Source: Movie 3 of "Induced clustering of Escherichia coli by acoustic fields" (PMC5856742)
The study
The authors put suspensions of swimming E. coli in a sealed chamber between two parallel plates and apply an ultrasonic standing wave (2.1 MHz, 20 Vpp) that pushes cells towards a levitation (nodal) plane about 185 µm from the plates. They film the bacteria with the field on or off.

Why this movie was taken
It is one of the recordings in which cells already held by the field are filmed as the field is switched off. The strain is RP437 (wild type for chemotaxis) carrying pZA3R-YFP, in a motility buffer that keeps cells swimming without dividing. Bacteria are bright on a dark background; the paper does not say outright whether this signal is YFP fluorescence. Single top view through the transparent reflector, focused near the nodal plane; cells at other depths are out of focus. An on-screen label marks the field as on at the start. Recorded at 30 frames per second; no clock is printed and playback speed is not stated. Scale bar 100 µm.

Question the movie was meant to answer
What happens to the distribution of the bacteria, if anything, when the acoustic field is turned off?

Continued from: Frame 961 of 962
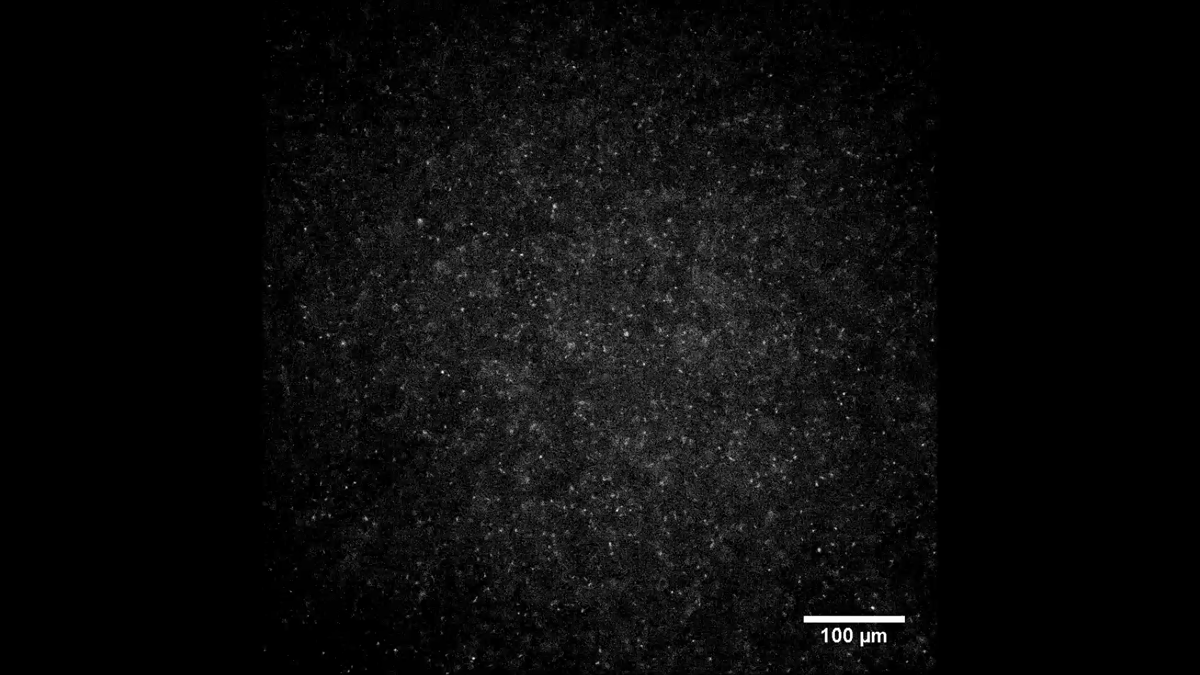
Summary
The acoustic field and flagellar swimming pull the *E. coli* population in opposite directions. Acoustic forces gather cells near the nodal plane, while run-and-tumble motility spreads them. Times assume real-time playback; this is not stated, but single cells after release cover about 13–16 µm/s in the plane, normal for *E. coli*.

With the field on (0–4 s), the cells form a dense, elongated crowd of roughly 800 by 400 µm whose outline stays constant; the dimmer first frame is a recording effect. Inside it the cells circulate in two mirror-image loops, streaming along the core at about 15–35 µm/s and returning along the flanks at 50–100 µm/s. It is a mobile crowd, not a stuck aggregate.

The field-off label appears at about 4.3 s. Within half a second the circulation has nearly stopped and cells move outward across both flanks. Patches peak about 1.2 s after release and smooth out. By 8 s the margin has advanced 30–45 µm. By 16 s the crowd is a broad haze, and by 24–32 s a faint, nearly round excess with scattered cells around it. Widening slows, as random swimming predicts, but the core keeps losing about a fifth of its brightness every 4 s. The long axis reaches the field's edge, so some of the rounding is cropping.

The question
When the field is turned off, the gathered bacteria disperse: the dense core fades to about a quarter of its peak, the short axis nearly doubles in width, and cells enter fluid that was nearly empty. Frames 1 and 123 show confinement, frame 243 shows dispersal under way after the field-off label, and frames 483, 723 and 961 show it continuing. No regrouping is seen, but 28 s is short: in other work *E. coli* aggregation towards its own attractant took minutes (PMC5056481).

The movie answers clearly for the distribution in this view: the crowd needs the field to persist. For mechanism, two-sided spreading with an effective diffusivity of 400–500 µm²/s, roughly a thousand times Brownian, together with visibly swimming cells, points to motility. There are no immotile controls here. In another recording of the paper (Movie 4), whose cells have an almost motionless texture under the field, the released cloud goes out of focus while keeping a definite outline instead of spreading; this fits, but I could not confirm what those cells are. Vertical movement is inferred, and complete evenness is not reached by the end.

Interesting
First, the trapped crowd circulates, and the loops disappear on release. The return speed exceeds typical swimming, so acoustic streaming is the likely driver; the same pattern appears in Movie 1, where a cloud of the same shape is gathered. High confidence in the circulation, moderate in its cause. Tracer beads and immotile cells in the same field would test it.

Second, the core briefly breaks into patches after release. They have twice the contrast seen under the field and persist for over half a second, so chance overlap does not explain them, and Movie 2 shows a far stronger version. Swimmers suddenly freed in a dense layer may move collectively; decaying flow is the alternative. Moderate confidence. Velocity correlations between neighbours, at different densities and without motility, would separate these.

Third, the fading has two phases. For the first 8 s after release the core dims as the short axis widens and the total signal in view is conserved, so sideways dilution suffices. Later, total signal falls to about 45% while widening slows. Cells probably leave along the cropped long axis and vertically, and thin haze drops below the displayed black level; sharp cells do not dim, so bleaching is probably minor. Moderate confidence. Three-dimensional tracking in a wider view would settle it.

